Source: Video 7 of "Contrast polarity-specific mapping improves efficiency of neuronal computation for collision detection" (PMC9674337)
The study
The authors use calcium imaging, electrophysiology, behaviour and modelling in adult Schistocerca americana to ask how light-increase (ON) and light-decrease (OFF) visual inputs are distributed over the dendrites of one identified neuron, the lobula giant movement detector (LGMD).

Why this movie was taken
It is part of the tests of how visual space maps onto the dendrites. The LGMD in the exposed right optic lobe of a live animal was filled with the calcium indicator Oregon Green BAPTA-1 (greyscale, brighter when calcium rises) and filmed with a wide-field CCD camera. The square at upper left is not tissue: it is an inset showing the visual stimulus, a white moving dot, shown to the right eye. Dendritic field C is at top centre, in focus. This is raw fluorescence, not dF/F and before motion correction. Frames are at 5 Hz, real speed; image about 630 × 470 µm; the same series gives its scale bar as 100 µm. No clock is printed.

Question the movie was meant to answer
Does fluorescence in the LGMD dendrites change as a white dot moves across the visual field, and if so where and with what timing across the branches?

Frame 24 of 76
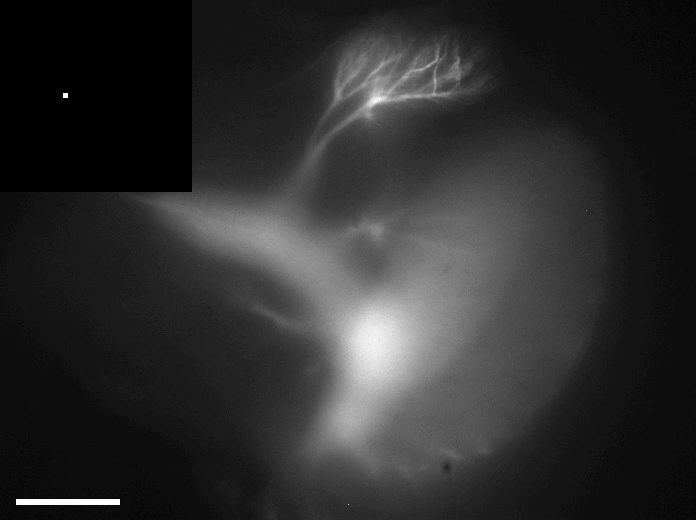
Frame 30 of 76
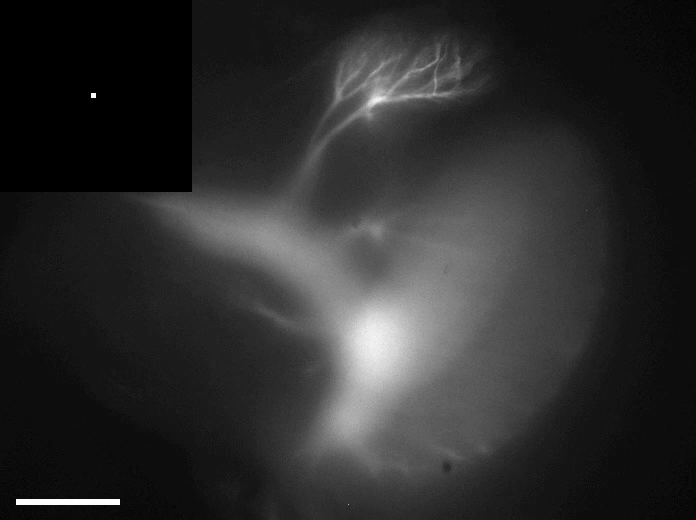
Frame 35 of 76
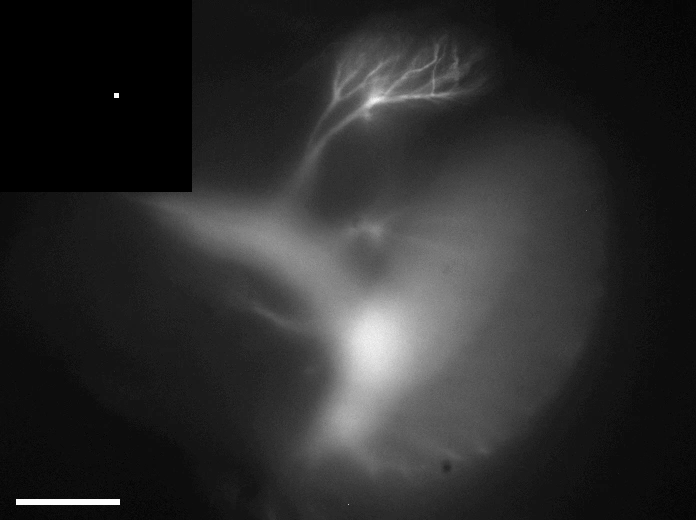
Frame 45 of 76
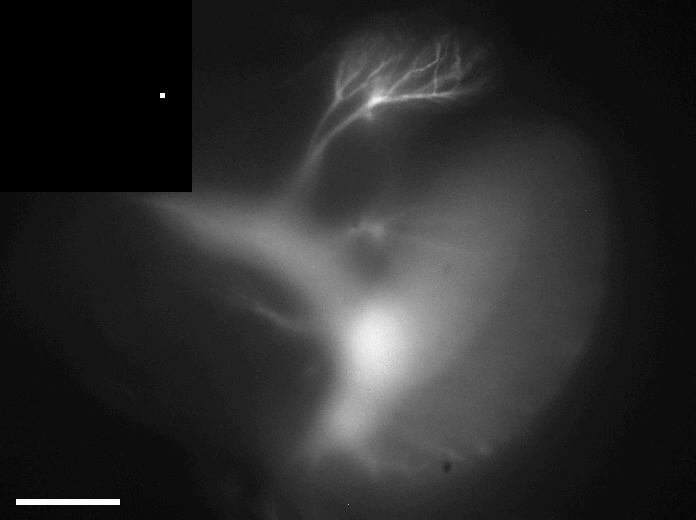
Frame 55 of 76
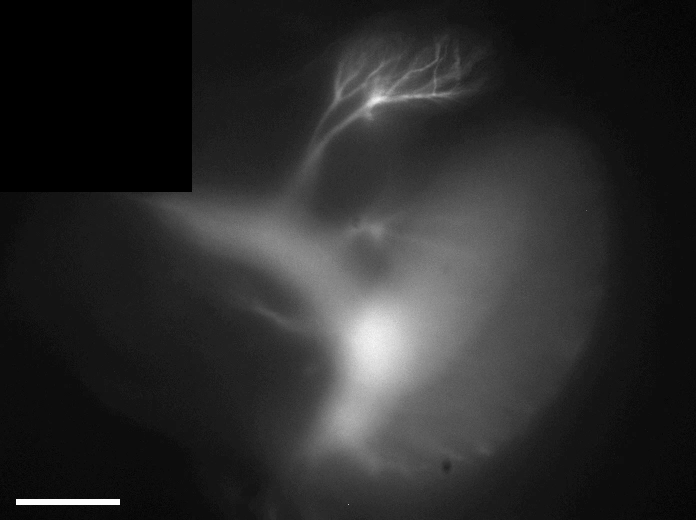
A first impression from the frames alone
Field C loses calcium while the white dot still has two-thirds of its path to travel. Seen: the twigs peak at about 69% above rest near frames 22-24, when the dot is a third of the way across. They fall to about 56% at frame 30, 48% at frame 35 and 40% at frame 45, although size, contrast and apparent speed of the dot do not change and it keeps reaching new facets. No twig takes over as others dim. Established: LGMD responses to small moving objects habituate and are restrained by lateral and feedforward inhibition, and the neuron's sensitivity varies over its visual field. Inference: an unmapped field C that simply summed equal inputs would stay raised throughout the sweep. Either the pooled drive adapts as a whole, inhibition arrives late, or afferents from the entry side are weighted more heavily. The first would be notable, because fresh facets should not be adapted unless adaptation occurs after convergence, on the LGMD dendrite or in wide-field interneurons.

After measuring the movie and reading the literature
Dendrites quiet down while dot keeps moving
In one grasshopper collision-detecting neuron, calcium in an unmapped cluster of dendrites peaks when a moving white dot is a third of the way across and then falls in all branches together; the paper's own graph already shows the start of this fall without discussing it, and the cause is untested.

The experiments that would name the cause, above all a reversed sweep, are not in these files. All three dot movies come from one cell and show the same path and speed, so elapsed time and place cannot be separated.

The LGMD receives light-decrease input on field A in a map of the eye, and light-increase input on field C without a map. The first reader noticed that field C dims while a white dot is still crossing.

The fall is real. The dot keeps constant size and speed. Registered twigs peak at 53.6% above rest at frame 23, with the dot 32% across, and fall to 45% at frame 30, 40% at 35 and 35% at 45. All eight branch clusters peak at frame 23 or 24. Drift, defocus, bleaching and saturation do not explain it. Field C also falls in mid-sweep in Videos 5 and 6, so 3 of 3 dot movies.

The fall is more than slow clearance of one long input. Deconvolution puts the drop in drive at frames 23-25 in Video 7 for four decay kernels. The amount left after that depends on the kernel and is partly an error, since some persists after the dot leaves.

Does field C fail on its own? In Video 6 it seems so: its drive falls below half at frame 26-28 and field A's at 35-37 with three kernels, and new activity still marches along field A. Two movies speak against a general rule. In Video 5 the gap is small or absent with three of four kernels. In Video 7 itself field A stops rising at frame 28, together with field C. Field A peaks also shrink along the sweep in Videos 5 and 6. So a loss of stimulus effectiveness or habituation shared by both fields fits Video 7 better.

Adaptation of the dendrite itself is less likely: in Fig. 3B field C keeps rising through three seconds of applied acetylcholine, though drug spread is a caveat. Position weighting, presynaptic habituation and delayed inhibition all remain.

The paper already plots the effect. Fig. 4F, stated to match this movie, shows subregions peaking near 2.5 s and falling, the largest from about 64% to 42%, by 5 s, where the axis ends. I found no comment on the fall in the text. At spike level, early and position-dependent peaks to translating objects are known in the LGMD's partner, the DCMD. What is left as new is small: a possible field C and field A split in one of three movies.

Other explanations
1. Bleaching, defocus, drift, saturation. For: raw movie with breathing. Against: checks. About 0.03.
2. Slow calcium clearance after a brief input. For: 8 s kernel leaves no drive after frame 24. Against: with the other kernels some remains, but part of that persists after the dot leaves. In all cases the drive stops or drops early.
3. Dot no longer effective on the eye. For: in Video 7 field A stops rising together with field C; its common-mode-subtracted sector peaks are 16.7, 10.4, 3.1, 1.0%; Methods mention a 4 s bar movement while the inset lasts about 8.2 s. Sector peaks also shrink late in Video 6 (27.8, 25.9, 22.6, 14.4, 5.1) and less in Video 5 (98.6, 84.4, 55.9, 57.5, 44.5). Against: in Videos 5 and 6 field A peaks still march on to frames 43-45. Not excluded for Video 7.
4. Field-C-specific shut-off. For: Video 6, C drive below half at frame 26-28 and A at 35-37 with three kernels (8 s: 21 and 33); 99th percentile rise at frame 32 is 0.3 in C and 28.3 in A. Against: Video 5 shows a small or absent gap (30 vs 32, 31 vs 39, 30 vs 31, 27 vs 30), Video 7 none.
5. Receptor or dendritic adaptation in field C. Against: in Fig. 3B field C dF/F keeps rising through a 3 s acetylcholine pulse (different preparation; spread of drug is a caveat).
6. Delayed inhibition onto field C or B. For: such inputs are described in the text. Against: hyperpolarisation raises calcium driving force, as argued for field A in PMC5997271. Untested.
7. Fixed latency or fixed place. White peaks at frames 23 and 25-26, black at 29-30 on the same path, so neither is constant across polarity, but the afferents differ.

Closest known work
Nearest: PMC9674337 (source; opened) itself, same data, fall plotted to 5 s, not discussed.
PMC12582412 (opened, passages): DCMD spikes to simple vertical translation peak before the object crosses the horizontal plane and depend on azimuth and direction. Same kind (early, position-dependent peak); differs in black objects, spikes, no dendrites.
PMC5997271 (Zhu 2018; opened, passages): field A calcium to translating black squares, lateral and global inhibition presynaptic to field A. Differs: OFF, field A; no field C time course in the passages read.
PMC5947989 (opened, passages): fields A and C membrane properties; cites Peron & Gabbiani 2009 on spike-frequency adaptation (not opened).
PMC5075876: abstract only.
Left as new: little; the course of field C after 5 s and its comparison with field A, in one cell. Searches found no study of field C adaptation; coverage is limited to open papers.

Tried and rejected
Bleaching, defocus, drift, saturation: rejected. Hand-over between branches: no cluster or column peaks late. My first version said field A keeps tracking the dot while field C fails and rested this on Videos 5 and 6; the added test supports it only in Video 6, so it is narrowed. Same-trial test of Videos 6 and 7 by residual correlation was uninformative (0.53-0.60 at all lags); that they are different trials is inferred from different rise and decay. In Videos 5 and 6 frame 44 repeats frame 43, so later times there are one frame too late. Video 7 field A is mixed with scattered light, dF/F display scaling is unknown, and the decay kernel comes from another cell, so amplitudes are rough. A check stopped with a memory error and was redone in a check.

